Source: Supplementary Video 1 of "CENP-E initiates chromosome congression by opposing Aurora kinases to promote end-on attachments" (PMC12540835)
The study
The authors film dividing human cells while changing the activity or amount of CENP-E (inhibitor, inhibitor washout, siRNA), and track kinetochores and centrosomes to study how chromosomes reach the spindle equator.

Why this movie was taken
It presents the lattice light-sheet assay used for large-scale live imaging. The cells are probably non-transformed, unsynchronised human RPE-1 cells expressing CENP-A-GFP (kinetochores) and centrin1-GFP (centrioles), as in the matching figure. That figure's cells had 80 nM CENP-E inhibitor (GSK-923295) for 3 h; whether this movie's cells were treated is not stated. One wide panel. Both markers are GFP: colour codes depth (bar at left, 0 to 14 µm), not different proteins. The clock runs from 00:00 to 600:00, read as minutes, over 301 frames, so about 2 min per frame. The assay's field is 1 to 1.5 mm wide; no scale bar is visible in the frames checked.

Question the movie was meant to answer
What can be followed in individual cells across a large field over many hours, and what do the cells do during that time?

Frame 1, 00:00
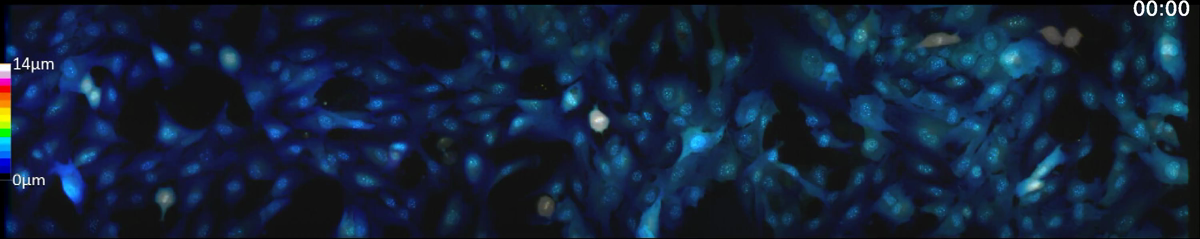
These are adherent human epithelial cells, probably RPE-1, cycling out of step, so at any moment most should be in interphase and a few in mitosis. CENP-A marks the centromeric chromatin on which kinetochores assemble, and centrin1 marks the centrioles at the core of the centrosomes that become spindle poles. In mitosis the cell rounds up, spindle microtubules capture kinetochores, and chromosomes gather at the equator before sister chromatids separate. From other work, CENP-E is a kinetochore kinesin that walks toward microtubule plus ends, helping to carry chromosomes stranded near the poles to the equator. The study asks how alignment depends on it; whether these cells received inhibitor is not stated.

At this moment the sheet is overwhelmingly in interphase: cells lie flat and spread, with CENP-A as scattered puncta across oval nuclei, and gaps leave room to migrate. At least four taller, compact cells, including the brightest one mid-field, instead hold their CENP-A signal as one short bar or cluster, so they are probably in mitosis with kinetochores gathered at or near the equator. Both markers are GFP, so centrioles cannot be told from centromeres with confidence here. The diffuse cell-body signal, stronger in some cells, is probably unincorporated fusion protein and varying expression. One touching, raised pair shows no such bar and may be recent daughters, but no division has been seen yet.

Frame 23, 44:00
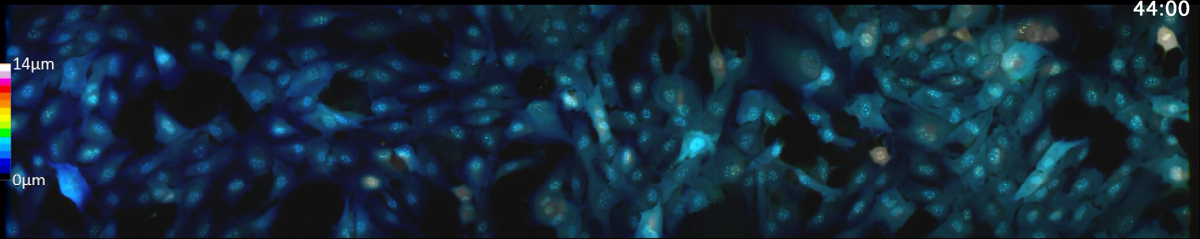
The sheet is now visibly cycling: at least six cells divide within 44 minutes, and one shows chromosome alignment directly. A cell along the lower edge arranges its CENP-A in a ring at 06:00 to 10:00, the rosette of prometaphase, then draws it into a bar about a quarter as wide by 20:00, a metaphase plate seen edge-on. The bar splits at 28:00 and two parallel bands move apart as sister chromatids separate; a furrow divides the cell by 34:00. Ring to anaphase takes about 22 minutes, so its kinetochores congressed and satisfied the spindle checkpoint without delay, although single kinetochores are not resolved.

The tall, round cell mid-field has split by 10:00, and its daughters re-spread from about 22:00. Two cells in the left half are paired by about 14:00 and 30:00, another at the lower edge by 14:00, and an elongated one at upper right by 22:00. Rounding probably reflects loosened adhesions and a tensed actomyosin cortex, which make room for the spindle; flattening marks mitotic exit.

At the far right, a bright cell retracts and rises, its nuclear signal compacting, probably entering mitosis, though detachment or death remains possible. The raised pair I suggested were recent daughters has not flattened, which weakens that reading. The sheet-wide apparent rise is probably focal drift, not thickening cells.

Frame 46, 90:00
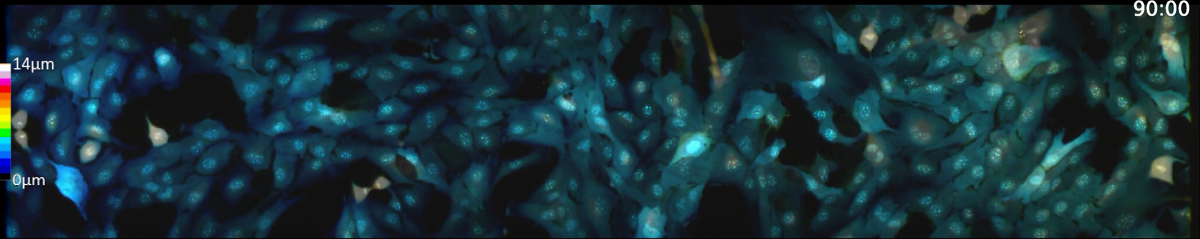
At least four cells complete mitosis in this interval while others enter it, so divisions stay asynchronous. The far-right cell that was retracting at 44:00 becomes a pair by about 60:00, and its daughters re-spread, which confirms mitosis over detachment or death. A raised cell beside the right-centre gap shows two parallel CENP-A bands, sister sets already apart, as it splits at 50:00; its daughters have begun flattening by about 68:00. A large cell at the upper edge holds a plate from about 58:00 and divides around 84:00.

In the left half, a cell whose nucleus already stood high at 44:00 keeps separate puncta until about 54:00, so it was then still in interphase or prophase. Its CENP-A gathers into a bar by 64:00, separates at 78:00 and the cell is two by 82:00. That is about 24 minutes from loss of the nuclear pattern to anaphase, which gives no sign of delayed alignment.

New cells round up beside the left gap and at the upper right. Near the right edge, a flat cell retracts and rises by 82:00. By 90:00 its nuclear signal is a bright bar, probably chromosomes gathering on a spindle, though no individual kinetochores can be followed. Neighbouring interphase nuclei keep dispersed CENP-A puncta.

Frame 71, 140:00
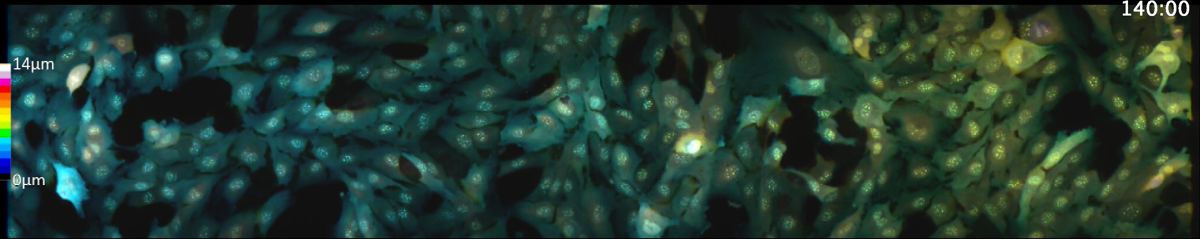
At least four more cells divide, including the newly rounded cells from my last note. The cell beside the left gap stays attached by a thin process, probably a retraction fibre, and splits by 104:00 to 106:00. One daughter elongates along that direction by 116:00, and both are much flatter by 132:00. Retained adhesions probably guide this re-spreading, as known in other adherent cells. Its raised neighbour holds a compact central signal, probably condensed chromosomes, but divides only between 116:00 and 124:00.

The upper-right cell shows its spindle cycle clearly: CENP-A that was still clustered near 80:00 forms a plate by 92:00 and two bands by 106:00, and the cell is a pair by 110:00. The right-edge cell holds its bar until about 100:00 and is also two by 108:00 to 110:00. Each passes from clustered chromosomes to separation in roughly 25 minutes, so bulk alignment is prompt, though a few stranded kinetochores would not be seen at this magnification.

Two bright cells, one at upper left and one mid-field, contract and rise without dividing by 140:00. They may be in mitosis, but the upper-left cell's tapered shape leaves detachment or stress possible. The broad apparent rise on the right remains probable focal drift.

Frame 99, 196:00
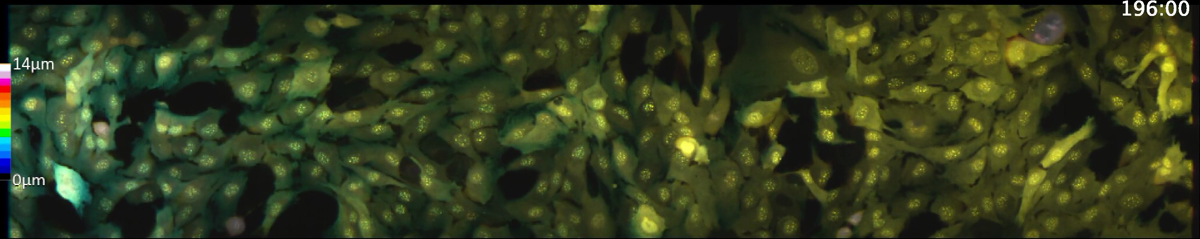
The sheet keeps cycling, with at least five cells dividing here. The tapered upper-left cell is already pinching at its middle by 150:00, so its bright band there is probably chromosomes just separated; it is two by 154:00, and its daughters re-spread from about 162:00. It was in mitosis, not detaching or stressed as I had allowed.

A cell near the upper edge of the left half gives the clearest sequence: its clustered CENP-A of about 150:00 forms a plate by 162:00, parts into two bands at 174:00, and the cell cleaves by 178:00. About 24 minutes is quick, which argues against strong CENP-E inhibition in this cell. The neighbour above the left gap is round by 158:00 and paired by 168:00; its daughters flatten and pull apart, still joined by a thin strand at 186:00, possibly a midbody bridge. A raised upper-right cell pairs around 168:00, and another at the lower right by 192:00.

Below the left gap, a cell turns its CENP-A from a ring at 158:00 into a plate by about 174:00 and still holds it at 196:00, so it waits longer at metaphase than the upper cell. The compact mid-field cell has not clearly divided; delay, stress or a non-mitotic state remain possible. The sheet-wide rise still looks like focal drift.

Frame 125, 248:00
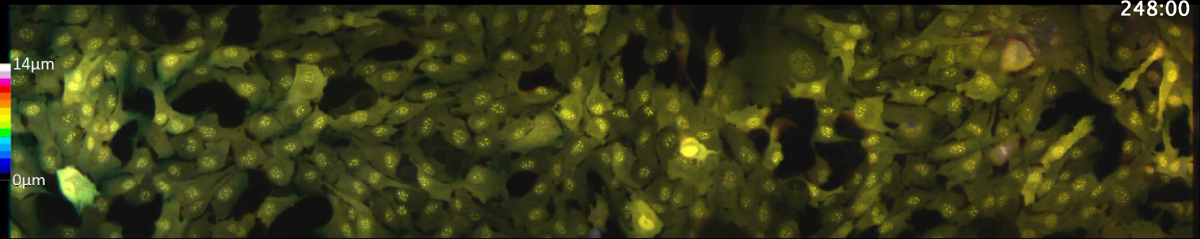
Mitotic exit continues across the sheet, with at least four cells dividing. The rounded cell at the margin of the left gap separates by 200:00 to 204:00 into two compact daughters, which lose height by 214:00 and by 230:00 lie flat with nuclei side by side. The cell below the gap that held a metaphase plate enters anaphase at about 198:00 and pairs by 204:00, some 40 minutes after its ring stage. A cell just left of the central-right gap splits at 210:00 to 212:00 and is flat by 224:00. A fourth, at the lower edge near mid-field, rounds by 230:00 and pairs by 240:00. Such fast re-spreading probably reflects falling Cdk1 activity, which relaxes the cortex and lets adhesions re-form. These exits again argue against sustained checkpoint arrest.

At upper right, the raised body where the early touching pair had settled sinks into the sheet after about 210:00 and leaves two separate clusters of puncta. These could be two sisters that re-spread very late, or one cell with two nuclei.

On the right, one cell has risen into a compact ball with a bar of CENP-A by 248:00, probably a plate. A large upper-right cell has become rounder but keeps its nuclear puncta. The bright mid-field cell still has not divided after more than 100 minutes, making a non-mitotic or stressed state more plausible, though prolonged mitosis is not excluded.

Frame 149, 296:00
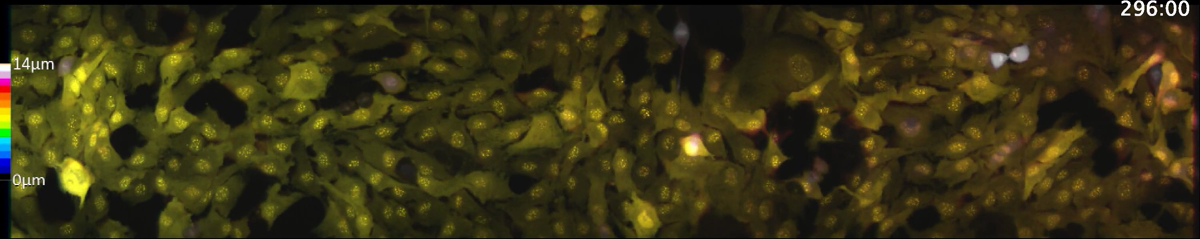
At least three cells divide, including both that were changing shape on the right at 248:00. The smaller one parts its CENP-A bar at about 260:00 and is two compact daughters by 264:00, which lose height from about 280:00. The large upper-right cell keeps its nuclear pattern until about 256:00, rises by 268:00, gathers a probable bar by 274:00, and stretches along one axis from 280:00. By 292:00 to 296:00 it is two lobes joined at a narrow waist. Its stretching probably reflects anaphase spindle elongation, with an actomyosin ring then pinching the cell. Its passage takes about half an hour, so its size brings no obvious delay.

Inside the central-right gap, a third cell turns clustered CENP-A at 256:00 into a plate by 264:00 and separates it at 280:00, becoming two by 284:00.

New cells enter mitosis. One in the upper gap right of mid-field withdraws into a raised body trailing a thin fibre, and a bright band lies across it from about 286:00, probably a metaphase plate at right angles to the fibre. Another in the left half rounds by 296:00. The bright mid-field cell rises from 288:00, reopening late mitotic entry, though detachment is equally possible. The large bright cell at far left draws in its margins, leaving a tapered tail, without dividing. The broad depth shift still looks like focal drift.

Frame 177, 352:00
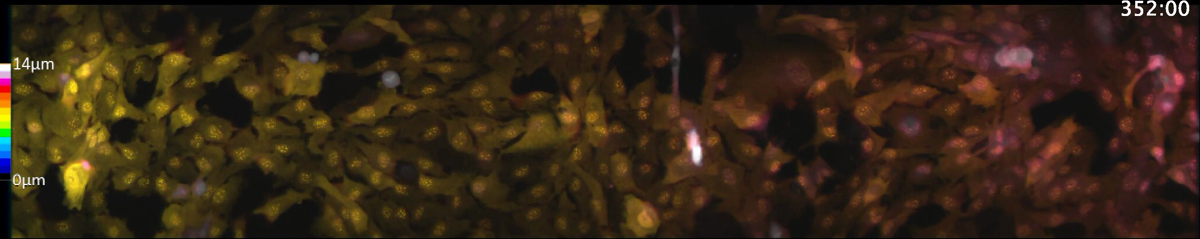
At least five cells divide here. In the upper gap, the fibre-trailing cell separates its CENP-A plate into two bands at 302:00 and is two bodies by 308:00 to 312:00. The daughters part along the line of the fibre and then elongate along it, so adhesions kept through rounding probably set both the spindle axis and the re-spreading, as reported in other cultured cells (PMC7521479, PMC7614879). A raised cell at the upper left also divides at about 308:00.

The long-ambiguous bright mid-field cell finally divides: it rises by 306:00, is a compact ball at 314:00 to 324:00, and is two daughters by 330:00 to 334:00, which begin to elongate by 352:00. I was wrong to favour a non-mitotic or stressed state; its earlier compact phase was probably interphase.

Two smaller cells in the left half, above and below the large spread cell, are paired by 348:00 to 352:00; the lower one shows a plate from about 320:00 that parts at 340:00. Their rounded neighbour had a CENP-A ring at 290:00 and has held a bar since about 310:00 without splitting. That is over an hour in mitosis, so its checkpoint has probably stayed on longer than in the others.

Interphase cells beside a left gap push ragged, probably lamellipodial, margins into it and narrow it. The far-left bright cell gains a raised knob, perhaps a bleb or overlying cell, without dividing.

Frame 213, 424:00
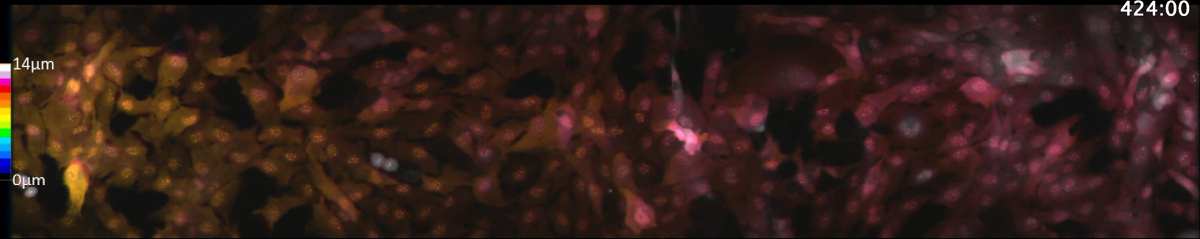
Mitotic exit continues across the sheet. The bright mid-field daughters lose height from about 364:00 and send thin, branching processes down between their neighbours. By 424:00 they form a lower, bent pair still in contact, so cortical relaxation and renewed adhesion probably proceed unevenly here, guided by the free space available.

In the left half, the neighbour I suspected of prolonged mitosis enters anaphase at about 360:00, is two by 364:00 and flattens by 388:00. From its ring stage this took about 70 minutes, some 50 of them with a bar already formed, so it was delayed but not arrested. A few kinetochores left off the plate could hold the checkpoint on, but they would not be seen here. A newly raised cell in the gap above it by 376:00 divides near 400:00 and then flattens. Another, lower down, loses its nuclear pattern by 380:00, forms a plate by about 390:00, separates it at 420:00 and is two round daughters at 424:00. That roughly 40-minute passage, with bulk alignment done in the first ten minutes, argues against strong CENP-E inhibition in that cell.

On the right, a raised, bright object is the nucleus of a large cell that stays flat and spread around it. Its CENP-A puncta form a crescent round a central mass and barely change, so this is an interphase nucleus bent over something, not a rounded mitotic cell. The far-left bright cell still has not divided. The sheet-wide apparent rise remains probable focal drift.

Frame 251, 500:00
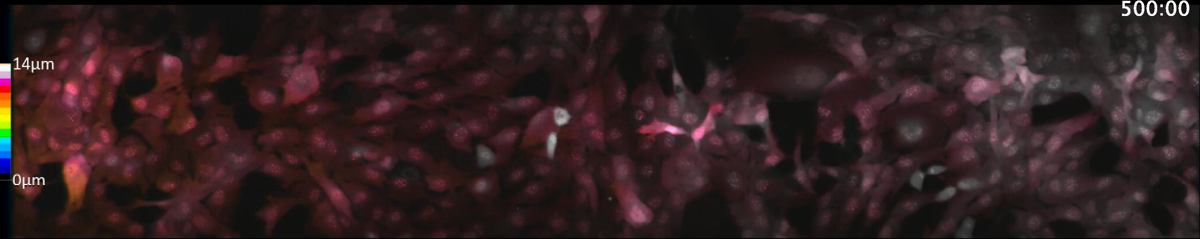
Sister cells finish separating in mid-field while new divisions continue elsewhere. The bright daughters polarise in opposite directions: each extends a broad, branched front, and the bridge between them thins from about 474:00 to a barely visible link by 500:00. Opposed crawling probably stretches the midbody bridge as the ESCRT machinery cuts it, though severing is not resolved.

Left of mid-field, a cell rises by 450:00, compacts by 462:00 and forms two bodies by about 482:00; the upper body stays round while the lower one elongates. At lower right, two adjacent raised cells each gather CENP-A into a plate. One holds it from about 462:00, separates it at 480:00 and is two by 486:00; the other holds it from about 476:00 and splits at 492:00, leaving four small bodies. Their near-synchrony could mean they are sisters. The left-hand pair seen at 424:00 flattens by 462:00. Plates that last only some 15 minutes before anaphase again argue against sustained checkpoint arrest.

On the right, the crescent-shaped nucleus of the large flat cell keeps its separate puncta throughout, as expected of interphase.

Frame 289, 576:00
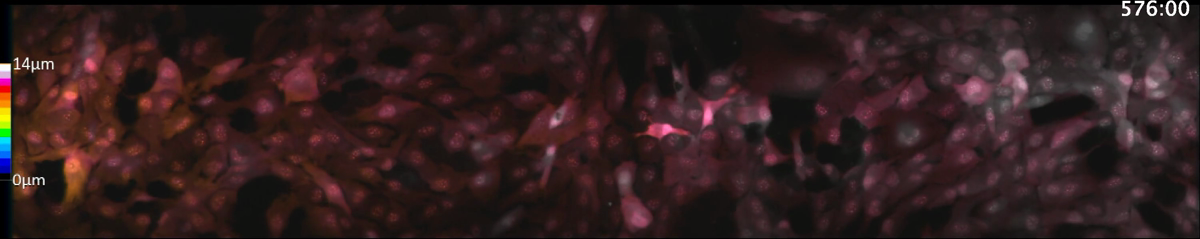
The bright mid-field sisters now behave as independent migrating cells. The faint link between them is lost from view by about 526:00, consistent with abscission, though the cut itself is not resolved. The left sister then draws in its trailing end, swings its broad front downward, withdraws it by 576:00 and sends out narrow processes on both sides; the right sister keeps one branched front. Local actin assembly and contact with neighbours probably set these directions.

Divisions continue. Near the upper-left edge, a cell shows the whole alignment sequence: CENP-A is still a loose ring at about 500:00, is a narrow plate by 506:00, and parts into two bands at 518:00, so bulk congression takes only minutes once the spindle forms. Beside it, a cell rises by 520:00, is paired by 546:00 and is much flatter by 576:00. Left of mid-field, a raised cell splits by 524:00, and the pair above it elongates as its round member re-spreads. At the lower-right edge a cell divides by 506:00, and the four bodies above it flatten by 526:00, supporting two completed divisions. These exits again show no sustained checkpoint arrest.

Below mid-field, a cell retracts and rises beside a bright tapered one, possibly entering mitosis. The left side's apparent lowering is probably focal drift.

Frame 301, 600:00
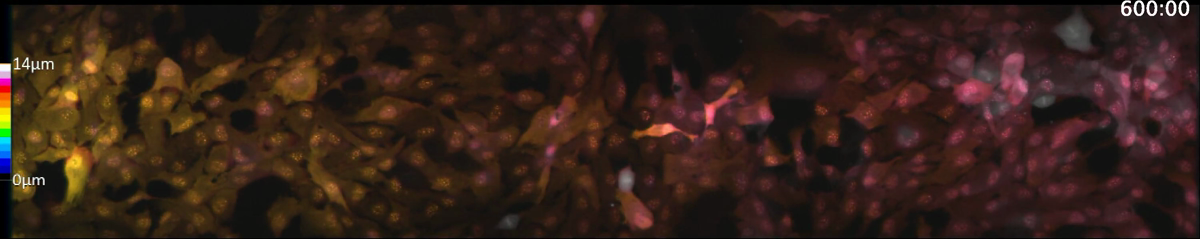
At least two cells wait at metaphase as the movie ends. Beside the right-hand gap, a raised cell holds a bright bar across its short axis from 576:00 through 600:00, probably CENP-A-marked chromosomes at the equator seen edge-on. It has not divided after some 24 minutes with a bar, so its checkpoint is probably still unsatisfied, although single kinetochores, and so any stragglers, are not resolved. Near the lower edge, left of mid-field, a smaller cell rounds up and its bar sharpens between about 582:00 and 600:00.

The largest change is at upper right, where a big cell draws in from about 582:00 to a tall, angular body beside newly cleared space. Its CENP-A gathers into a short oblique bar by about 594:00, so it is probably entering metaphase.

Below mid-field, the raised cell above the bright tapered one becomes a compact body. The two already had separate outlines, so this is probably one cell rounding against its neighbour, not a division. The right-hand bright sister extends its branched front further, and the far-left bright cell remains undivided. Most nuclei keep dispersed CENP-A puncta, and the sheet-wide lowering is probably focal drift.

Over ten hours, at least 40 divisions argue against population-wide mitotic arrest. The short time most clearly seen cells need to align and separate their chromosomes is hard to reconcile with strong CENP-E inhibition, though treatment is not stated.

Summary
Adherent human epithelial cells, probably RPE-1, cycle asynchronously here. Most stay flat in interphase, with dispersed CENP-A puncta marking centromeres. To divide, a cell rounds, builds a spindle, aligns and separates its chromosomes, then splits and re-spreads. From other work, CENP-E helps carry polar chromosomes to the equator, and the spindle checkpoint delays anaphase until kinetochores attach.

At least six cells divide by 44:00 and at least 40 by 550:00. In the clearest, a CENP-A ring at 06:00 to 10:00 tightens into a plate by 20:00 and parts at 28:00. A cell in the upper gap holds a plate from 286:00, separates it at 302:00 and divides along its retraction fibre. The bright mid-field cell rounds from 306:00 and divides by 334:00; its daughters polarise oppositely by 500:00 and lose their visible link by 526:00. Three more cells hold probable plates at 600:00. Interphase cells meanwhile migrate and reshape gaps. The sheet-wide depth change is probably focal drift.

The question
Largely answered. Individual cells can be followed through rounding, alignment, anaphase, division, re-spreading and migration across a large field for ten hours. In favourably oriented cells CENP-A shows ring, plate and separating bands, so mitosis can be timed (06:00 to 28:00; 256:00 to 280:00; 494:00 to 518:00). Of ten cells timed from clustered chromosomes to anaphase, seven take about 22 to 26 minutes, two about 40 and one about 70. Single kinetochores and centrioles are not followed at this magnification, so a few stranded chromosomes could be missed.

The paper's own control cell takes about 24 minutes, whereas its example CENP-E-depleted and CENP-E-inhibited cells keep kinetochores near the poles and take several hours. In HAP1 cells, 50 nM of the same inhibitor lengthened mitosis from 34 to 197 minutes (PMC10257419). These cells therefore probably had working CENP-E, but the treatment is unstated and the timed cells were those most clearly seen.

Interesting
First, the bright mid-field sisters extend fronts in opposite directions while their link thins (474:00 to 526:00). Traction might promote abscission, or simply follow weakening of the bridge. The opposed movement is clear, its role uncertain. Labelling the midbody and ESCRT-III while inhibiting or confining migration would test this.

Second, one left-half cell holds a bar from about 310:00 to 358:00, when others separate theirs within about 15 minutes. A few unattached kinetochores could keep its checkpoint on, or its plate could be slow to mature. The delay is secure, its cause a guess. Following Mad2 and single kinetochores in such cells would distinguish these.

Third, two very large flat cells keep unusual interphase nuclei and never divide: one outsized, above the central-right gap, and one that becomes crescent-shaped round a central mass, to the right of that gap. They could be polyploid after an earlier failed division, a moderate-confidence guess since spreading also enlarges nuclei. Counting centromeres and centrioles at higher magnification, with DNA content and p21 staining, would test it.

